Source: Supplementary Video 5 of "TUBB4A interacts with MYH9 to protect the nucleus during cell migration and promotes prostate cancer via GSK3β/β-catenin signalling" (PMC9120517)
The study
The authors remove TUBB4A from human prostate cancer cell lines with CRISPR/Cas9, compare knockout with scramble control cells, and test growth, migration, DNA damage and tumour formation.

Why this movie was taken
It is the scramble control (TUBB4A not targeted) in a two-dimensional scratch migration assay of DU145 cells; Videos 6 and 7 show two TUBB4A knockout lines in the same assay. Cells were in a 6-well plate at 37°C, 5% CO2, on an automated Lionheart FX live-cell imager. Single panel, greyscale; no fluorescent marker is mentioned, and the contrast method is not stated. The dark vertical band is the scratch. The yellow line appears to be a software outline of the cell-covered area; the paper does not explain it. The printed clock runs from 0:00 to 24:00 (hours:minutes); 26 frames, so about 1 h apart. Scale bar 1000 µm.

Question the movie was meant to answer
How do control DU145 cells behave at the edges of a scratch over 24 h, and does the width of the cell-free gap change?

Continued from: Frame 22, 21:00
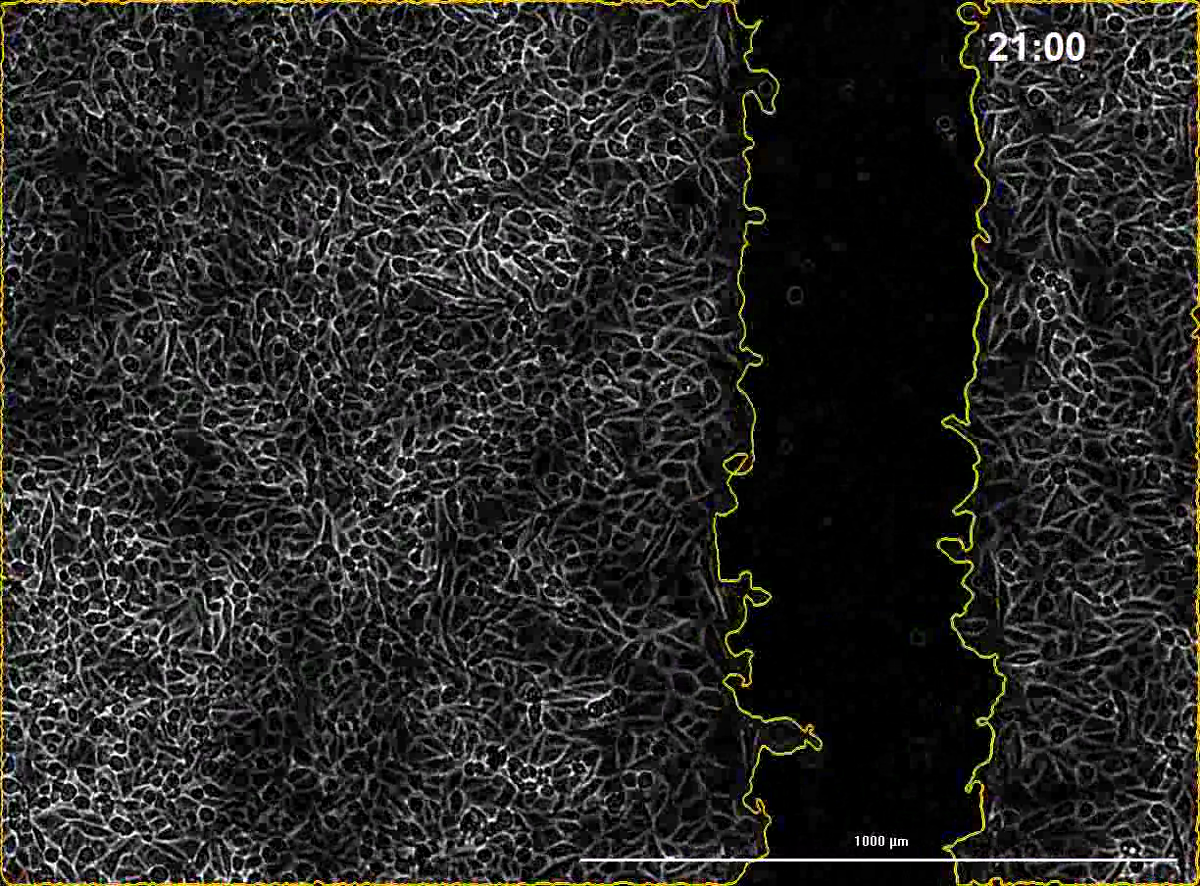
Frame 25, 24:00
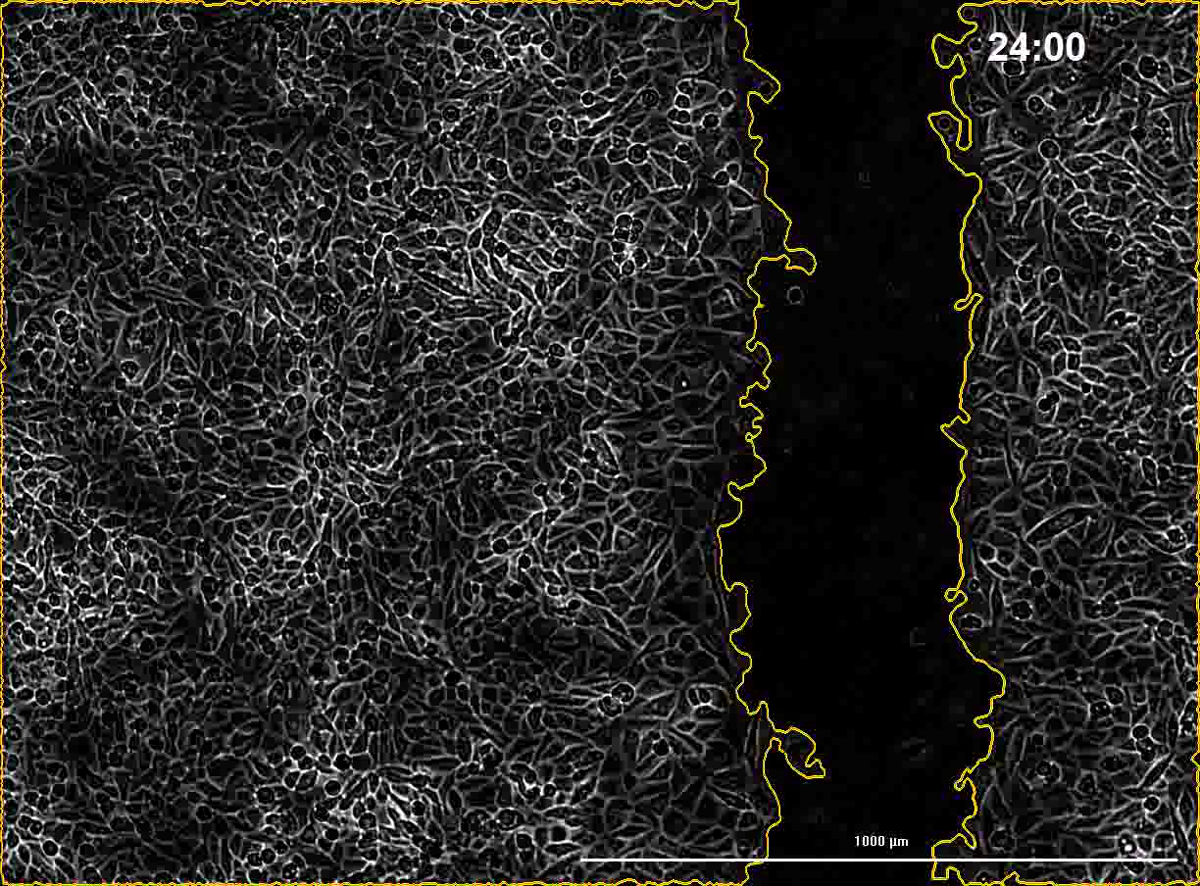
The sheet is still moving inward as one cohesive collective when the movie ends, so the control cells have halved the gap but not closed it. It narrows from about 385 to 350 µm, close to 6 µm/h per front with debris fixed in place. Speed thus fell from about 14 µm/h to a slow plateau near 5-6 µm/h, which fits edge cells first spreading into the space and then a margin about 200-300 µm deep crawling forward, while the sheet behind it never drifts.

Cell division contributes to that margin: behind the left-hand recess a flat cell rounds up at 22:00, is a doublet at 23:00 and a pair of daughters at 24:00, and a further doublet higher on the same side at 23:00 is probably another.

No cell detaches. Followers still tend to point toward the gap, but the outermost cells on the left, and a broader zone of about 200 µm on the right, show little preference. The left-hand recess, still edged by cells lying along it, lags again, so local tension, traction or drag probably varies. A wedge grows from the upper left-hand front after 22:00, but its tip meets a body already there, and the new right-hand loop likewise captures a stationary body.

A strongly outlined region deep in the left-hand sheet fades after 21:00 without a fall in cell density, so it reflects contrast, not packing.

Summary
DU145 cells behave as a coherent sheet whose margin, not its interior, moves. At 0:00 the sheet is compact cobblestone bordering a gap of about 700 µm. In the first hour edge cells spread about 12 µm into the space while cells 50-120 µm behind stay put; by 3:00 these follow, and the fronts advance at about 14 µm/h. By 6:00 edge cells are larger, sparser and elongated toward the gap for several rows. Advance slows to 8-10 µm/h through 9:00, then averages 5-6 µm/h until 24:00, when about 350 µm remains. Cells beyond roughly 200-300 µm show no net drift, so an early push from deep crowding is unlikely; spreading of edge cells, then crawling by a margin that pulls followers, explains the two phases better. Followers keep pointing toward the gap, but the outermost rows lose that orientation from about 12:00 on the left and 15:00 on the right. Several cells divide, in the gap at 2:00 and behind the left-hand front near 9:00, 21:00 and 23:00. Junctions, actin and microtubules are unlabelled, so forces are inferred.

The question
Control cells move into the gap from both margins as a cohesive sheet, with roughly equal contributions. The gap narrows from about 705 µm at 0:00 to 565 at 6:00, 480 at 12:00, 405 at 18:00 and 350 at 24:00, so about half closes and the fronts never meet. The width question is answered clearly, because the change far exceeds outline error and loops around stationary bodies. The behaviour question is answered in large part: spreading, elongation, cohesion and divisions are visible, but lamellipodia and forces are not, and the share of closure owed to division is unknown. It shows one field, and alone says nothing about TUBB4A.

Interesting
1. Front speed falls more than twofold as edge cells stop enlarging and the outermost row loses its orientation, while followers stay aligned. The end of spreading, weaker protrusion or drag from the stationary interior may limit speed. I am confident of the slowing and the motionless interior, moderately of the orientation change, and unsure of the cause. Traction force microscopy with labelled actin at different starting densities would separate these.

2. Isolated cells in the gap flatten, and one divides at 2:00, yet they and the daughters barely travel. Neighbour contact may supply persistent direction, or the scratch may have injured some cells, though the division shows at least one was healthy. Confidence is moderate, as few cells are involved. Tracking sparsely plated cells, and disrupting E-cadherin in the sheet, would test this.

3. The left-hand recess hardly advances from 18:00 to 24:00 and is edged by spindle cells lying along the margin. In other epithelia concave edges favour purse-string contraction and convex edges crawling [PMC12527913]; that, substrate damage or local drag could explain the lag. Confidence in the lag and cell alignment is good, in the cause low. Barrier-removal gaps, which leave the substrate intact, with labelled actin and adhesions, would help.

